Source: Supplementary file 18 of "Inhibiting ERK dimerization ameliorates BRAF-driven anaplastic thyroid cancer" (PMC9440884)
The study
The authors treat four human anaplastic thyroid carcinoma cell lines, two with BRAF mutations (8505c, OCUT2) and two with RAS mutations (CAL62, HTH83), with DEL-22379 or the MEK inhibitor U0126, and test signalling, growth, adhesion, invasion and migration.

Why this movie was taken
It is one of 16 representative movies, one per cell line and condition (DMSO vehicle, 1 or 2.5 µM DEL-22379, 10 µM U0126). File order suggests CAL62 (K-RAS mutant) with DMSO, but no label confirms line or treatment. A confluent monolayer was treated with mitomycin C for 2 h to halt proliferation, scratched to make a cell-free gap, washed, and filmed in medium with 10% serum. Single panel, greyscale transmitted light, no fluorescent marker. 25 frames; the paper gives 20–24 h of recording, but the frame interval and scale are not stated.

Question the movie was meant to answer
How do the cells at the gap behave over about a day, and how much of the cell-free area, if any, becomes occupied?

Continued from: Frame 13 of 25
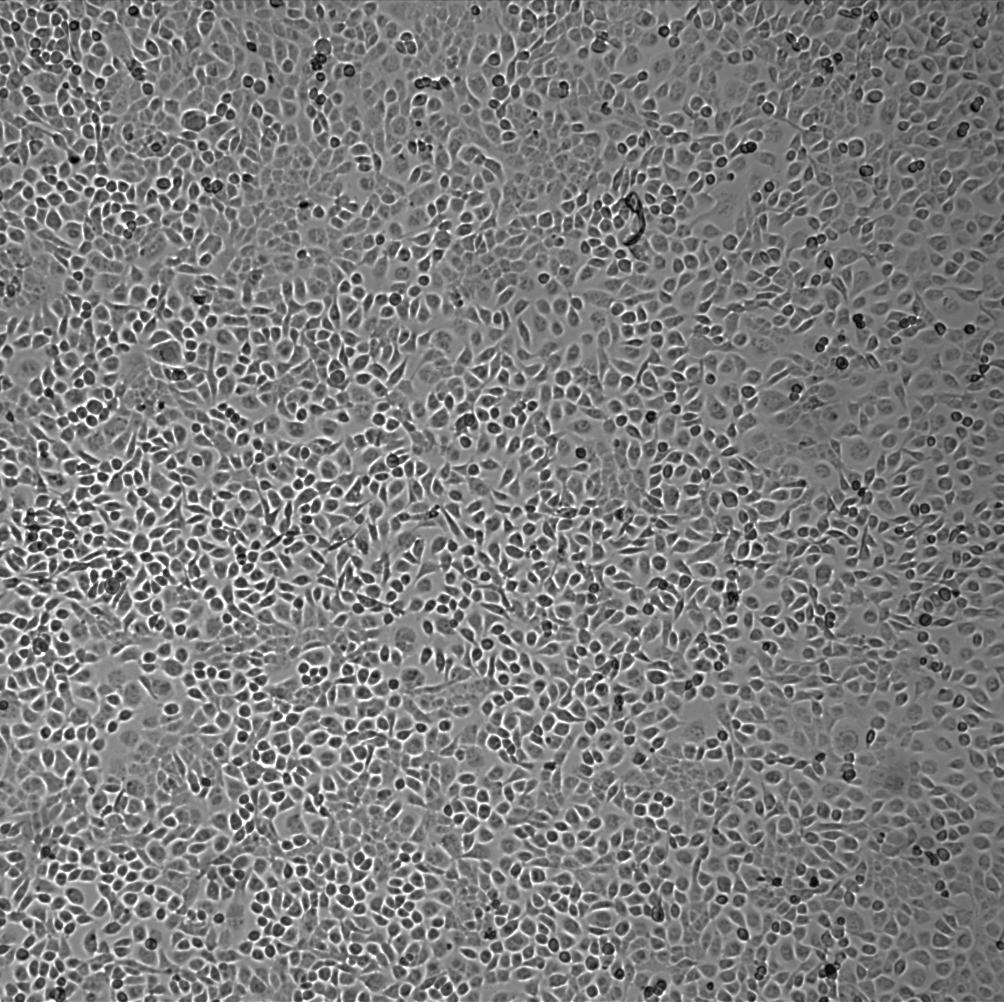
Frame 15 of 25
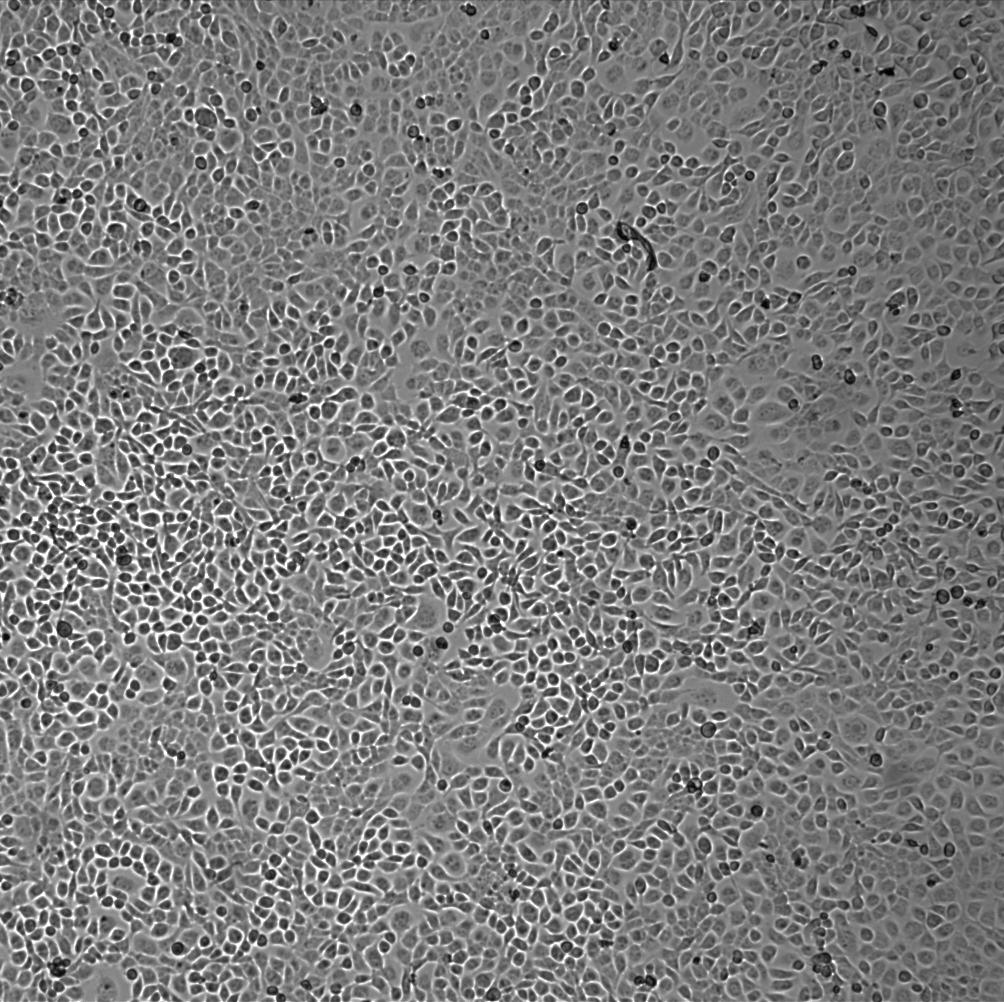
The population is still converging after closure and now compacts in the former gap. A dark strand in the upper sheet and large flat cells in the lower sheet move toward each other by roughly a cell length over two frames. Whole-field drift cannot explain these opposing shifts, but the pace looks slower than during closure, so resistance from crowding may be building.

Cells in the densest part of the old gap are changing shape: many spindles have given way to compact, polygonal cells with bright rims, consistent with taller bodies and smaller footprints. Protrusions have less room there, so neighbours probably confine one another. Elongated cells persist in less crowded stretches.

Behind the lower front, large cells now lie broadly spread beside tightly packed ones. They probably take up area vacated by smaller, more mobile neighbours. Convergence and spreading can account for this uneven density without proliferation, although occasional late divisions cannot be excluded.

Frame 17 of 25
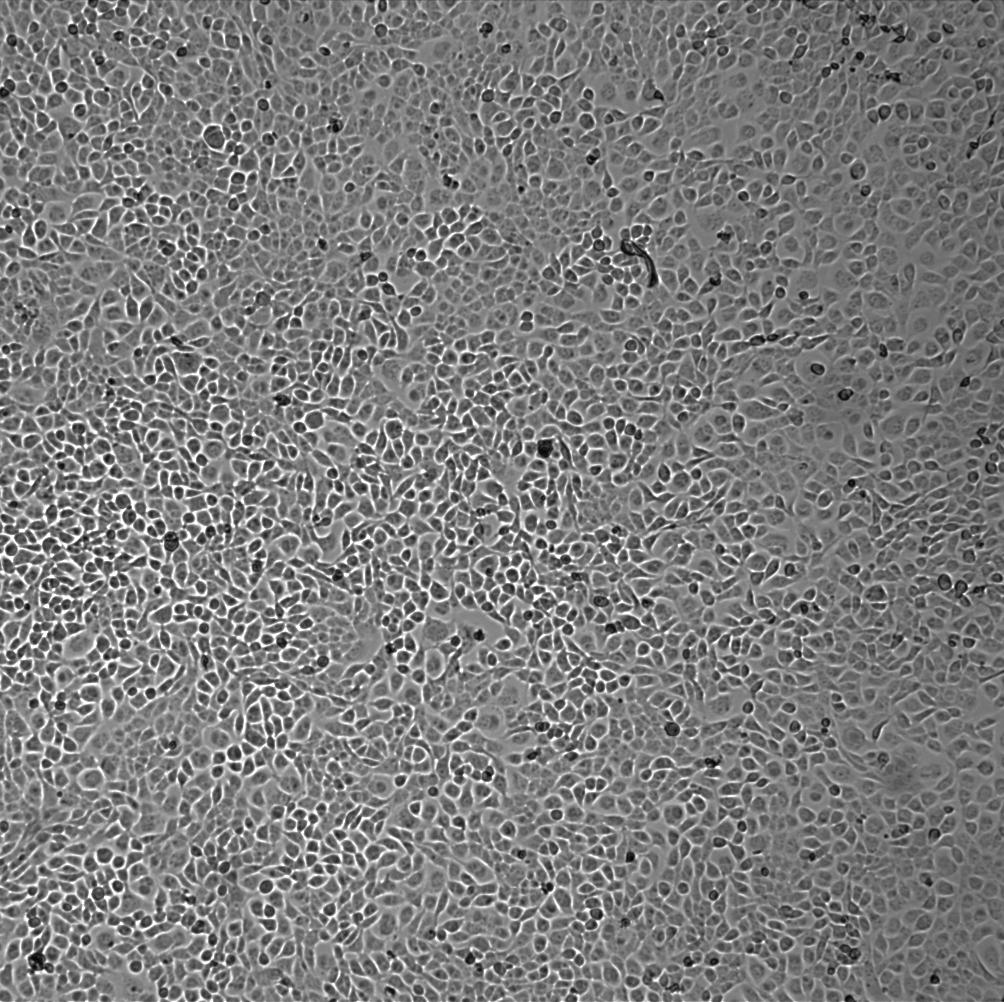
The population is shifting from convergence into the old gap toward local mixing within it. The dark strand in the upper sheet and nearby compact cells still move toward the former wound, but large flat cells around the old lower margin no longer share one direction: one slides along the wound by one to two cell lengths, while another stays nearly in place and spreads a broad, thin lamella. With open space gone, directional guidance has probably faded while actin-driven protrusion continues. Crowding is therefore redirecting migration more clearly than stopping it.

Small compact cells now surround the large flat cells that had been elongated behind the lower front, and those cells occupy less uninterrupted area. Cells rearranging like this would even out density without division. The densest region still holds compact, bright-rimmed cells mixed with spindles, so no orderly epithelium has formed.

Within it, one rounded cell becomes a dark, irregular clump, possibly dying or being squeezed out, though loose debris on top is also possible.

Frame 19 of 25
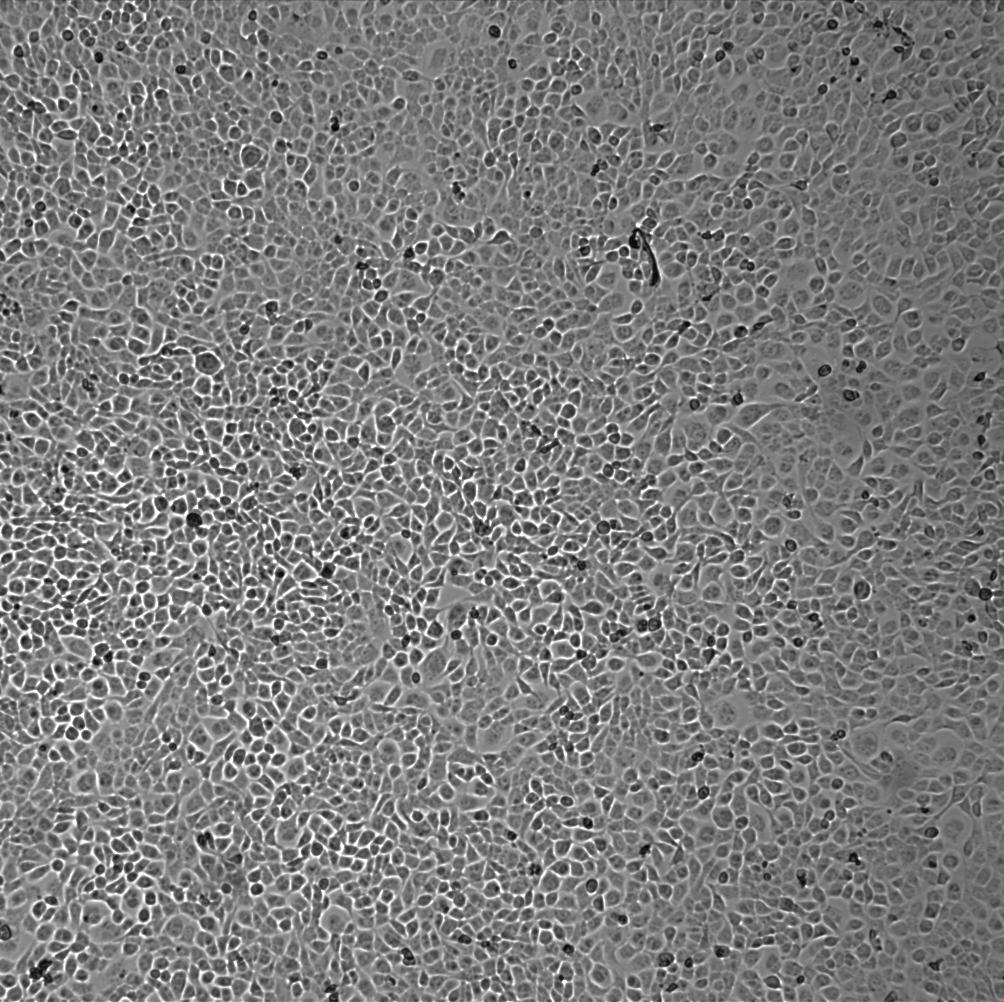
The population is now mixing within a filled sheet, with little left of the convergence that closed the wound. The dark strand in the upper sheet has nearly stopped advancing, yet a large rounded cell in that sheet travels one to two cell lengths, mostly along the old wound. The large flat cells move little, and one below the old gap drifts slightly away from it. Motility therefore persists but has lost its shared direction, probably because neighbours on all sides give each cell competing cues.

Crowding also limits protrusion: the flat cell that had spread a broad lamella loses most of it, leaving a small pale triangle hemmed in by compact cells. Bright-rimmed clusters in the upper sheet become less distinct, fitting local dispersal, although focus may contribute.

The dark clump in the old gap breaks into smaller fragments, which favours a dying cell or loose debris over a viable rounded cell. Elsewhere a large cell rounds up and stays round; without a visible division, mitosis, stress and detachment all remain possible.

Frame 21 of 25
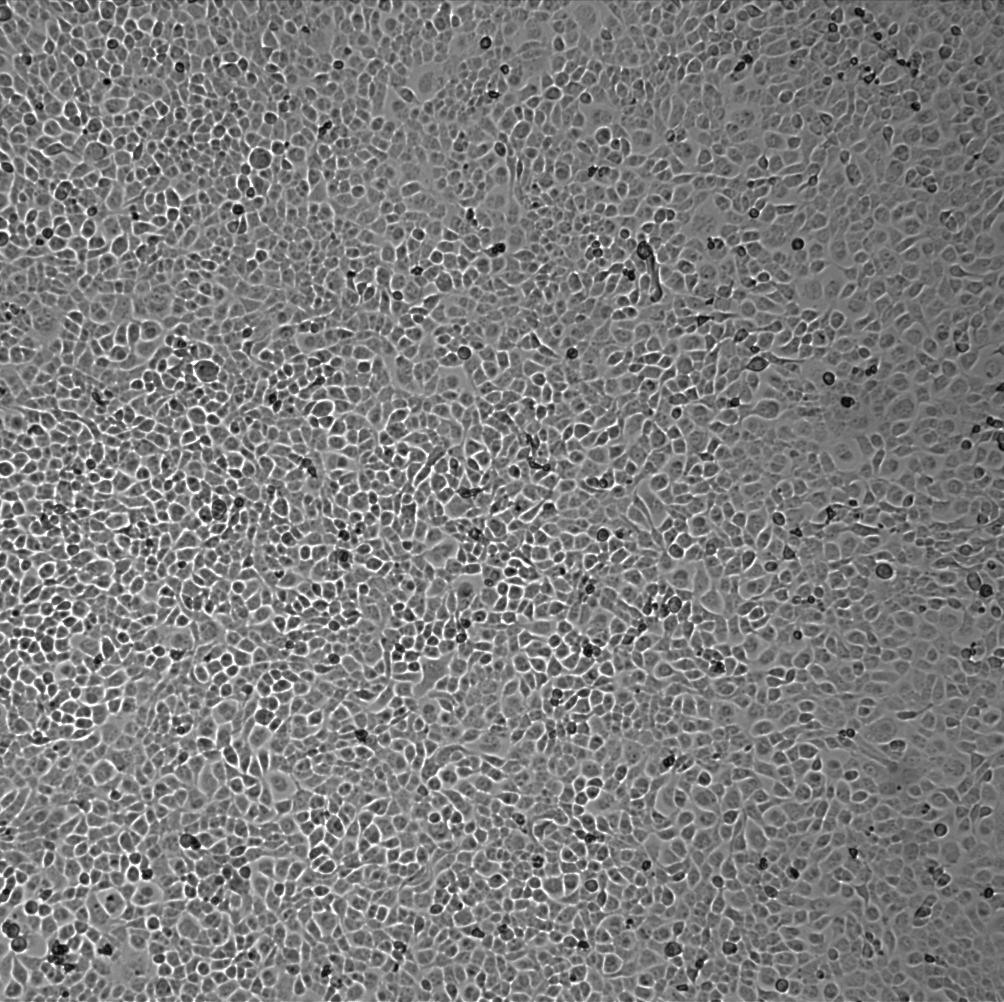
The population remains a filled, locally mixing sheet with no reopened gap, so closure has held while individual cells keep moving. The directional response is largely over. The dark strand creeps only slightly farther, and the large rounded cell that had travelled along the upper sheet nearly stalls.

Around the old lower margin, one flat cell slides along the wound by roughly one to two cell lengths, another puts out a broad lamella, and the pale triangle left by the earlier lamella shrinks further. Actin-driven protrusion probably still opens in small weak spots between neighbours, then retracts as compact cells press in. In the dense old gap, more spindles give way to polygonal shapes, consistent with confinement.

One dark rounded cell there becomes a paired, then less compact cluster; late division, fragmentation or a rounded neighbour could explain it. The other large rounded cell stays round without visibly dividing, making an ordinary brief mitosis less likely.

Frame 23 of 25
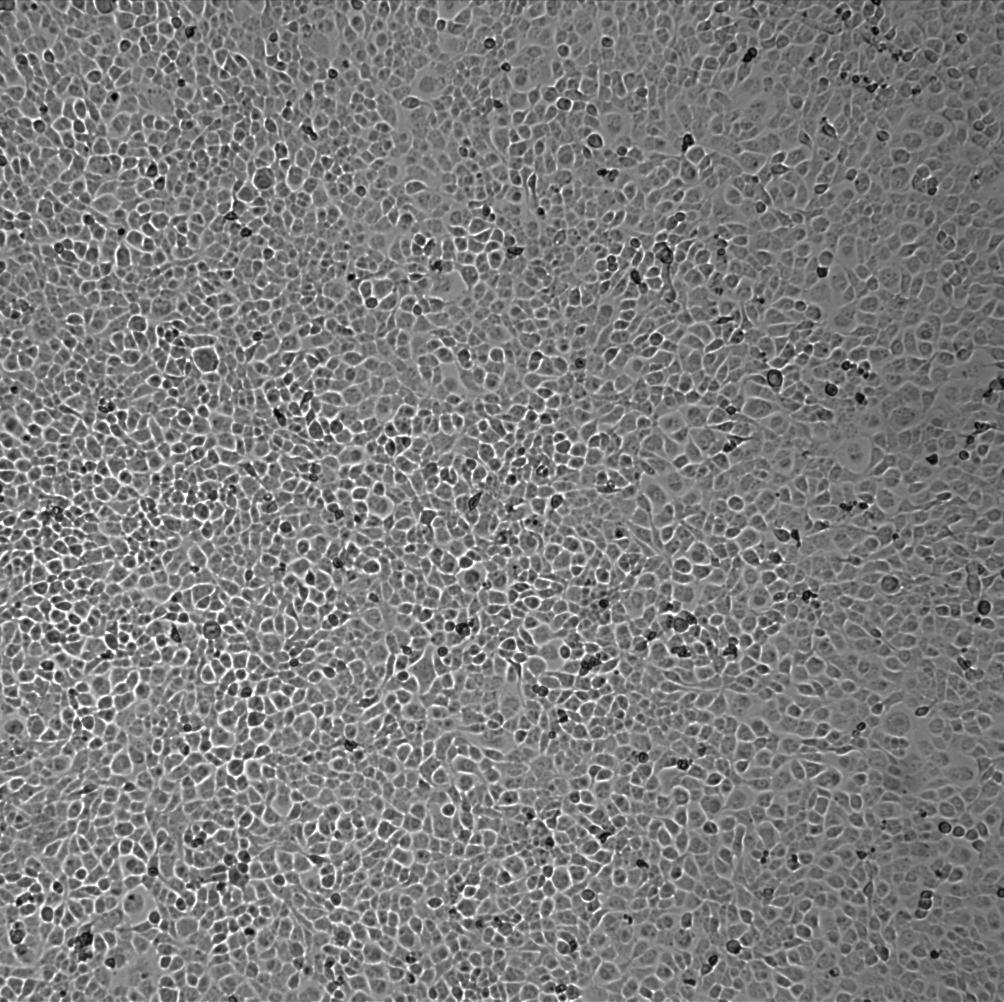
The population stays closed and is becoming more uniform as local rearrangement evens out its packing. In the old gap, fewer spindles remain and compact polygonal cells form a more continuous mosaic. Below it, the sharp boundary between a bright-rimmed cluster and flatter cells softens, and some broad pale cells give way to smaller neighbours. Local dispersal and confinement probably explain this, though focus may sharpen or soften the rims.

Residual movement is short-range and varied. The dark strand no longer advances; it thins and shortens behind a rounded end, which fits either a retracting cell tail or a dying cell or debris breaking up. One large rounded cell deep in the upper sheet shifts about a cell width toward the old wound, while another nearer the old margin stays nearly in place but takes on a broader, polygonal outline, suggesting it is re-spreading among its neighbours. Neither visibly divides. Crowding therefore seems to limit net travel without abolishing shape change or neighbour exchange.

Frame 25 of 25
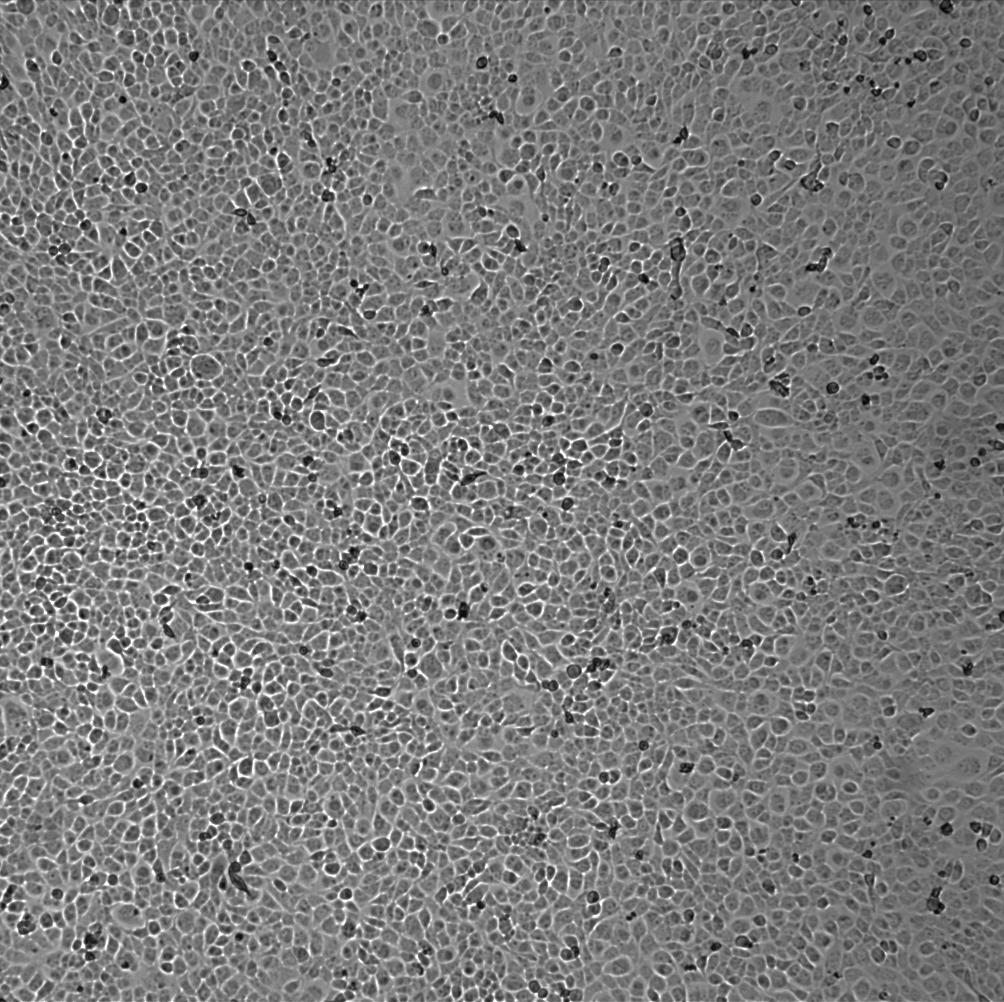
The population ends as a closed, crowded sheet whose cells still change shape and exchange neighbours but no longer share a direction. Small lamellae open and close locally: the pale triangle beside the old lower margin narrows to a sliver, while another broad, flat cell becomes exposed in the upper sheet. The large rounded cell near the old upper margin stays in place but becomes paler and less dark-centred, which supports re-spreading over division.

Some cells are probably dying. A dark rounded cell in the upper sheet, intact one frame ago, is now an irregular cluster, consistent with fragmentation, although detachment or overlying debris could look similar. The dark strand slides by up to a cell width along the old wound but advances no farther toward it.

Overall, migration and spreading occupied essentially the whole gap by about mid-recording, and it never reopened. The original sheets paid for this by thinning: their cells now lie about a fifth less densely than at the start, while the whole field holds roughly a quarter more cells. Inflow from outside the field probably supplied many of them. Mitomycin C makes growth an unlikely main driver, but it was not complete, since two isolated cells had probably divided early on. Without the matched conditions, this movie cannot show how far ERK signalling contributed.

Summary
The carcinoma cells close the wound by individual crawling and spreading, only loosely coordinated by the sheet. If 25 frames span the stated 20–24 h evenly, each frame is about 0.8–1 h. The cells first re-flatten (frame 2, about 1 h), then both margins advance onto bare substrate (frame 4, about 3 h). Pointed and fan-shaped leaders move ahead while followers loosen and spread behind them. This fits actin-driven protrusion, integrin grip and weak cell–cell adhesion, though no molecule was imaged. About half of the original gap width remains at frame 7 (about 5–6 h), and closure is still speeding up then: the gap loses about three-fifths of what is left by frame 9. The sheets first meet at frame 10 (about 7–9 h), and the gap is essentially filled by frame 13 (about 10–12 h). Convergence continues to about frame 15, then gives way to local mixing by frames 17–19. Through frame 25, crowded cells become mostly polygonal, with small transient lamellae, short-range movement and probably some cell death. Crowding therefore probably removes the shared direction before it stops motility.

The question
The movie answers this clearly for the field shown. Cells at both margins migrate into the gap, slowly at first and then faster, and occupy essentially all of it. Frame 1 shows an open strip spanning about two-fifths of the field's height, frame 7 the active fronts, frame 10 the first bridge and frame 13 near-complete occupation. Later frames show no reopening. Exact timing and speed remain uncertain because the interval and scale are not given. Migration is directly visible and does most of the work, but growth is not fully removed: two isolated cells in the gap each become a pair by frames 3–4, most simply by dividing. This movie alone cannot assess DEL-22379, U0126 or the role of ERK, because the line and treatment are unconfirmed. Two companion films of similar-looking cells differ in pace: in file 19 the sheets close about a frame sooner, while in file 21 open floor remains at frame 14. Their treatments are not labelled either.

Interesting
1. The cells keep converging after contact, and one side of the former gap becomes about a tenth more crowded than the upper sheet just behind it (around frames 13–15). Averaged across the field the difference is only a few per cent. Their polarity may outlast the free edge, or contact inhibition may be weak. I am fairly sure of the movement, less sure of the extra crowding, and unsure of the cause. Nuclear tracking with velocity maps and Rac or ERK biosensors would test this.

2. Very large, flat cells lie among the small ones, shift individually and become hemmed in by compact neighbours (frames 9–21). They may be polyploid or senescent. I am confident of the size difference, not of its cause. DNA-content imaging, a senescence assay and size-sorted migration assays would help.

3. The flanks thin by about a fifth as the gap fills, yet the field ends with roughly a quarter more cells than it began with (frames 1 and 25). A dark strand deep in the upper sheet is carried about eight cell widths toward the wound, and a large cell about six, so cells must have entered from outside the field; a few divisions also contribute. I am fairly confident of the thinning and inflow, less so of the exact counts, and cannot say how the gain is shared. Wider-field nuclear counting with EdU and phospho-histone H3 would distinguish these, and a caspase reporter would measure cell loss.

